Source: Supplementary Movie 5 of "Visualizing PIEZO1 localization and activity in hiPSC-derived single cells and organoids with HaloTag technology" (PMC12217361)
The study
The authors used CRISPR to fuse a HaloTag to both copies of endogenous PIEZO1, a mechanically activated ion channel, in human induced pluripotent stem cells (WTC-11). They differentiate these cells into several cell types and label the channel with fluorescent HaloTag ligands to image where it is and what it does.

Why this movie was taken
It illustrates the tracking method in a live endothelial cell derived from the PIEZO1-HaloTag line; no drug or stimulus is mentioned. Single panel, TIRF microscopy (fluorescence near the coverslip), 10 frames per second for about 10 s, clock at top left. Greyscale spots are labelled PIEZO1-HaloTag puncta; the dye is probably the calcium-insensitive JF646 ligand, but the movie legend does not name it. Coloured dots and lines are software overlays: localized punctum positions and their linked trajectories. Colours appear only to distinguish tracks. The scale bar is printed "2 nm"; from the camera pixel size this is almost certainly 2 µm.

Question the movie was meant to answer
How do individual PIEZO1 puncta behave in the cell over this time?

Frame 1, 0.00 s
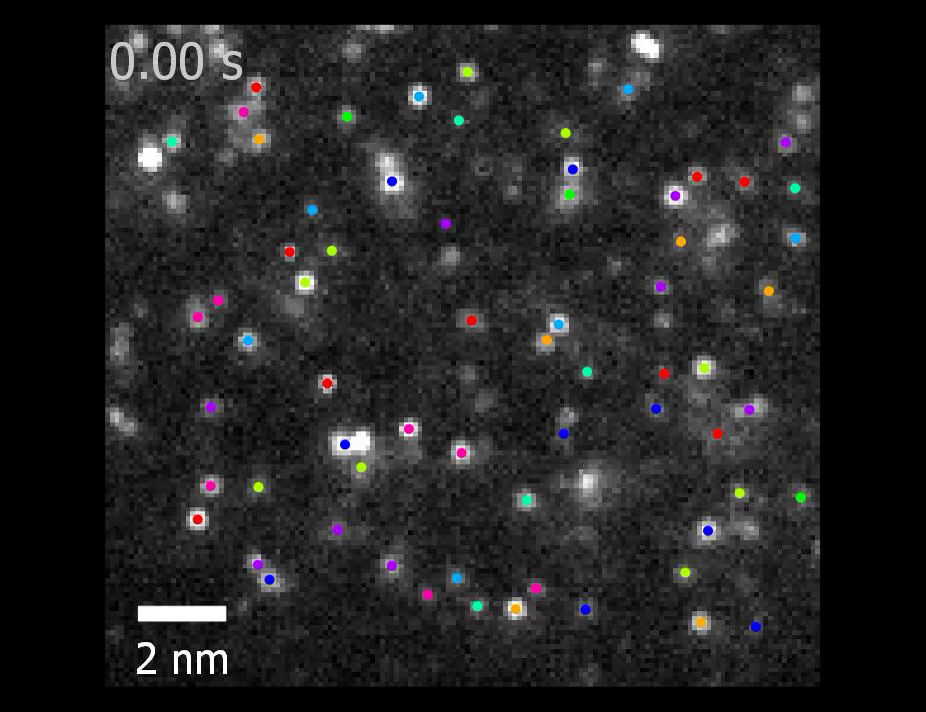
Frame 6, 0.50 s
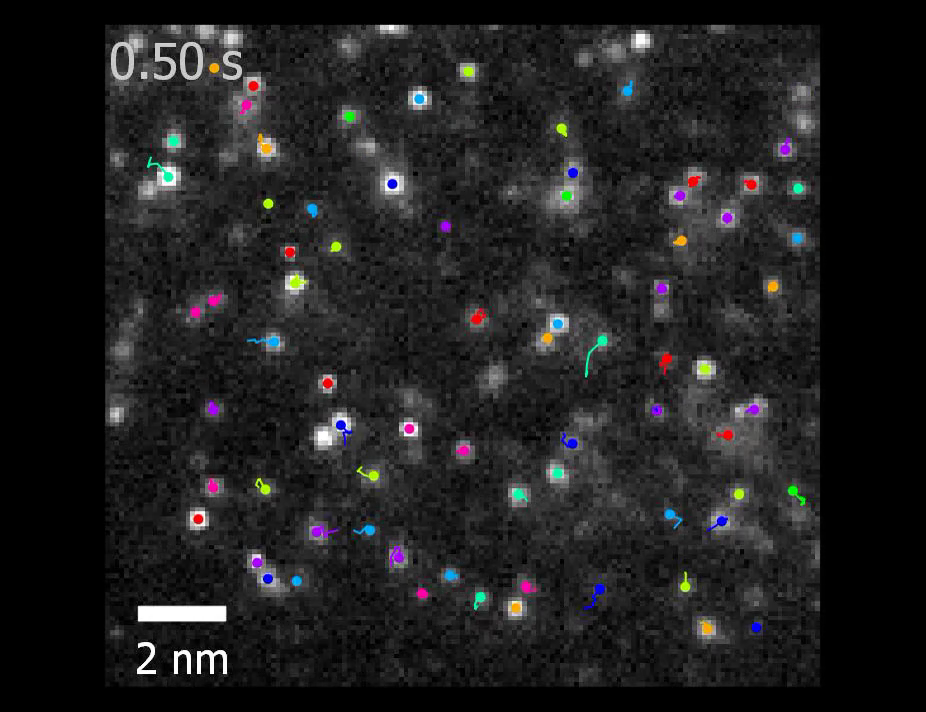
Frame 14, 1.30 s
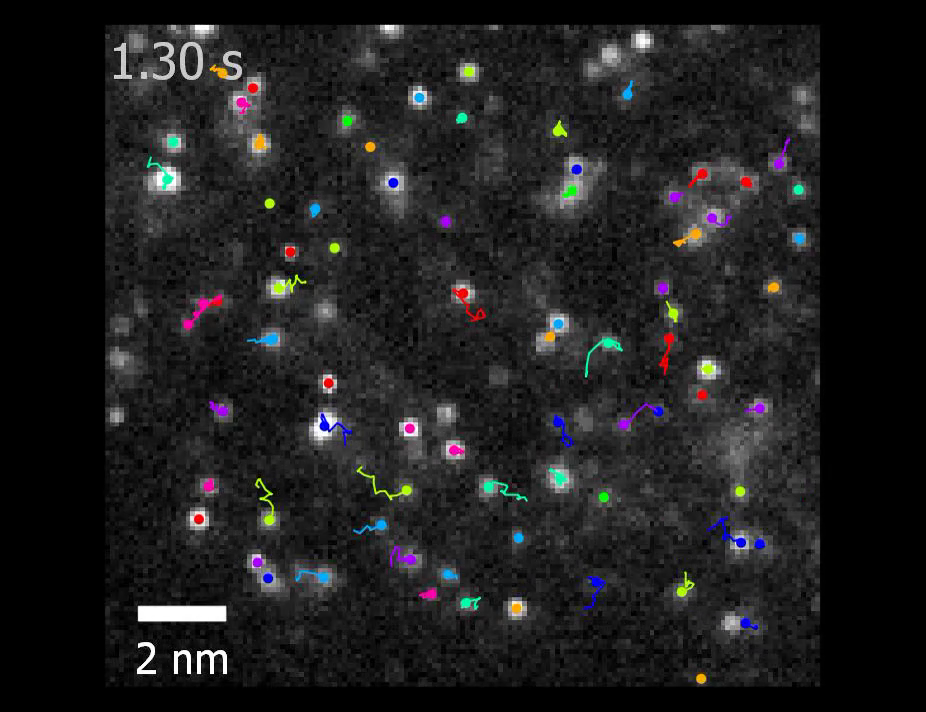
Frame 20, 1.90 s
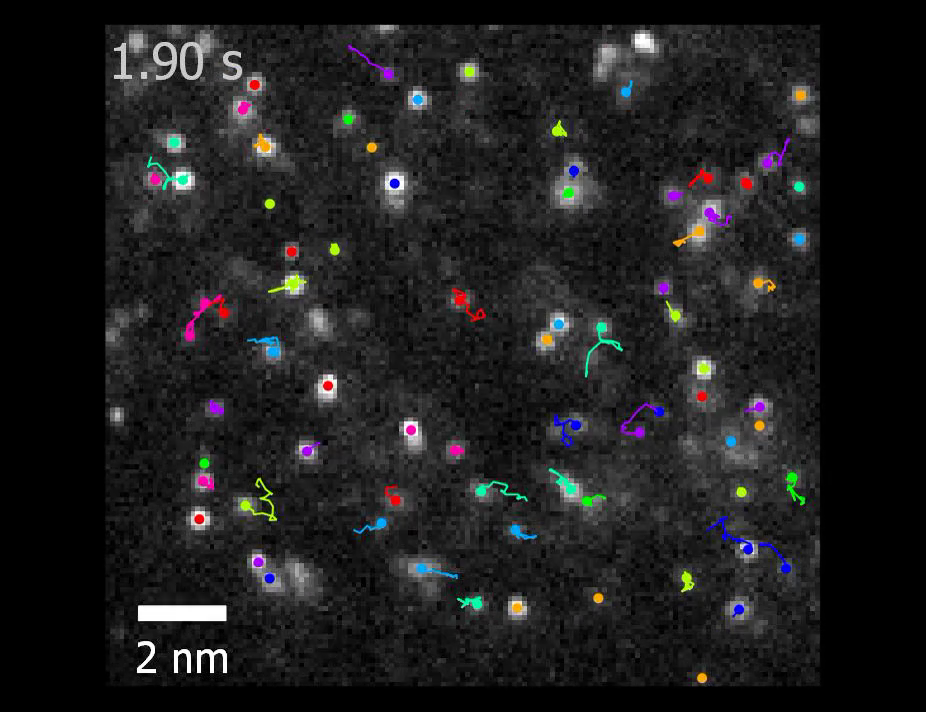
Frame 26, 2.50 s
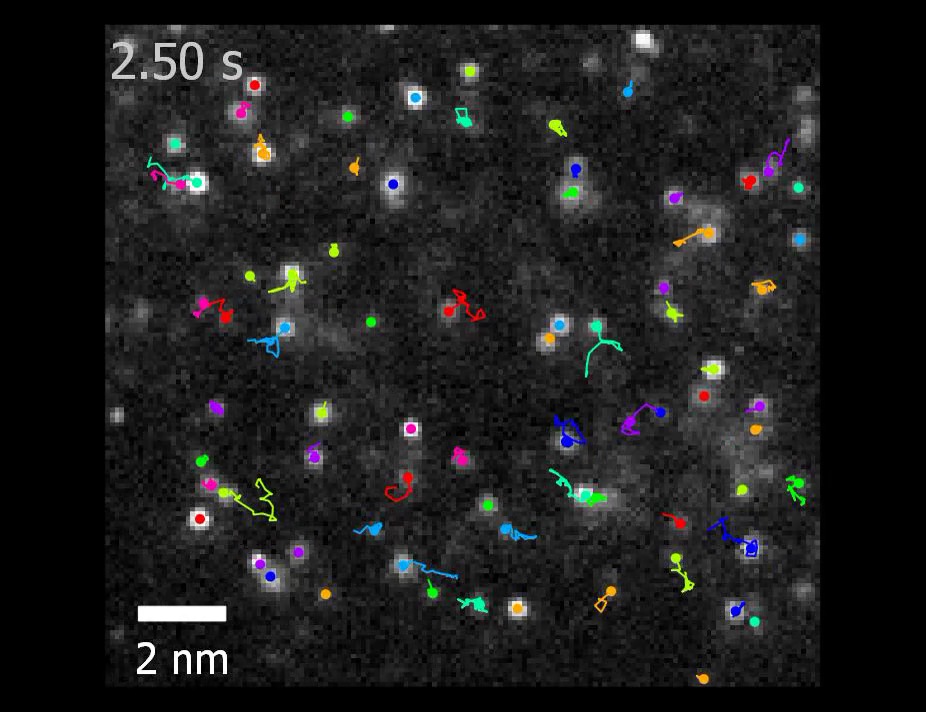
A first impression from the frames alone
Two PIEZO1 puncta probably start as a pair, separate, then find each other again and stay together. The notes treat the initial bright pair and the later recurrent pair as separate stories, but the tracks suggest they are the same partners. The brighter member leaves near 1.4-1.8 s for a still neighbour, while the dimmer one stays behind under a new track. The visitor leaves near 2.3-2.5 s. The left-behind punctum, continuously tracked from 1.9 to 3.3 s, then moves up to it, and they overlap at 3.5 s. Two puncta then stay within about 0.9 µm of each other to 9.9 s. Return of the same partners would favour a shared membrane compartment, a loose tether or a common scaffold over a single chance encounter. The weak links are identity during the overlap with the still punctum and possible swaps later.

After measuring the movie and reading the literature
Two channel spots part, then meet again
In one living endothelial cell, two bright PIEZO1 spots start side by side, separate to about 1.7 micrometres while one passes a stationary spot, and about a second later probably meet again and stay within a micrometre; this was seen once and chance has not been ruled out.

PIEZO1 channels wander in the membrane as bright puncta. The first reader proposed that two of them begin as a pair, separate, and find each other again. What cannot be tested here comes first: identity through merges needs two colours, I followed only one pair in one movie, and I did not count reunions of other pairs.

I recovered camera pixels, masked the overlay, and fitted three spots in every frame. Two bright spots begin side by side, at most 0.71 um apart for 1.7 s. The brighter moves onto a still, dimmer punctum while its partner stays below. A mobile spot then leaves, and a dimmer one remains in the still spot's place, so the visitor probably came and went. Separation peaks at 1.67 um at frame 23. Both spots then travel 0.7-0.9 um and meet at frames 35-36. Two spots then stay within 0.95 um to the end, although frames 56-73 are mostly unresolved and one spot later dims by half. The reunion is likely, not certain.

Is it more than chance? Parting and re-meeting is ordinary in simulated independent puncta (0.3-7 per movie), and so is long co-residence (0.4-3.3 pairs per movie). The full sequence is rare, 0-0.01 per movie. It was picked because it looked striking, and the simulations ignore the known subdiffusion of PIEZO1. Chance is not excluded.

What keeps them close is untested. After reunion their steps are uncorrelated, with 24-28 resolved steps, so no link is detected. Independent walkers in a disc of 0.45-0.5 um radius reproduce the spacing. But the centre of the pair keeps drifting without a plateau, one spot did not slow at the shortest lag, and the meeting place is 1.5 um from the start. A fixed shared patch is therefore not supported; slow independent wandering suffices. Early co-movement of the pair hints at a link but rests on poorly resolved frames.

The source paper reports mobile and immobile classes and sub-linear MSD, with no pair analysis in what I read. Same-partner re-association is known for the IL-4 receptor, and confined and hopping Piezo1 in red cells. This is one anecdotal case of a known kind. Sparse two-colour HaloTag labelling, with re-encounter times compared against simulation, with and without actin disruption, would decide.

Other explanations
1. Shared confining region, no link (about 30%). For: two independent walkers in a disc of radius 0.45 um average 0.41-0.42 um apart, 0.45 um seen. At 5-frame lag apparent D drops from 0.066 and 0.136 to 0.024 and 0.037. Against: the MSD of the pair centre in frames 36-100 keeps rising (0.010, 0.036, 0.054, 0.093, 0.171 um^2 at lags 1, 5, 10, 20, 30) without a plateau; a fixed 0.45 um disc should level off near 0.10 (my arithmetic). At 1-frame lag one spot did not slow (0.052 to 0.065). The meeting place is 1.5 um from the start and 0.83 um from where they parted. No membrane, actin or ER marker.
2. Loose tether or moving scaffold (about 10%). For: in frames 1-17 the centre moved 0.83 um with separation at most 0.71 um, joint chance 0.0015-0.009 under independence, and 4<COM^2>/<rel^2> was 1.6-2.0, but on only 3-6 resolved steps; post hoc. Against: separation to 1.67 um, step correlation -0.25 to -0.36 at lags 3 and 5 in frames 18-34, and none later. Supplementary Movie 1: correlation -0.006 at 0.6-0.8 um, 0.028-0.045 at 0.8-1.3 um.
3. Identity swap at S or later (about 25% before frame 36, about 40% over the movie; a separate question from 1 and 2). For: S dimmed, the second spot later halved. Against: S kept its place and stayed the dimmer.
4. Drift, replay or tracking artefact (under 3%): checks. The software tracks do break or probably change spot at merges.

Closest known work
Nearest: PMC5519985 (opened in passages). IL-4 receptor subunits re-associate with the same partner after dissociating, followed directly in some trajectories, and attributed to actin-based microcompartments. Same: reunion of one pair. Differs: ligand-bound receptor, compartments assumed under 100 nm, actin-drug test, many co-trajectories. Left as new here: one probable reunion of PIEZO1 puncta over more than 1 um, cause untested.
PMC9750178 (opened): Piezo1 in red cells, confined diffusion (200-600 nm) with hopping, no clustering; no pair re-encounter in the passages read.
PMC12820997 (opened): PIEZO1-tdTomato mobile and immobile classes, mobile class subdiffusive; no pair analysis in the passages read.
PMC2952625 (opened): TRPM8 particles, attributed to vesicles, in corrals of about 0.75 um radius with hopping; no pair reunion in the passages read.
PMC4643199 (abstract only): true interactions are hard to separate from chance colocalisation.

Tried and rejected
- Own detection and linking over the whole field: lost spots at merges and under overlays (82 tracks of at least 10 frames); used for mobility and density only, so reunions in other pairs were not counted.
- Brightness as identity: clipping, overlay and visits make it too variable (S 211, 311, 135, then 232).
- Confinement: disc simulation matches the spacing, but the pair-centre MSD does not level off, so a fixed patch is not claimed.
- Step correlation: none after reunion; low power; no verdict for frames 1-17 (3-6 steps).
- Population test in Supplementary Movie 1: 23,303 tracks, correlation -0.006 to 0.045. Too coarse for contacts, no planted positive control, weak null.
- Supplementary Movies 2-4 and 6-10 not opened: by title and legend, other cell types, calcium dye, single puncta or 3D.

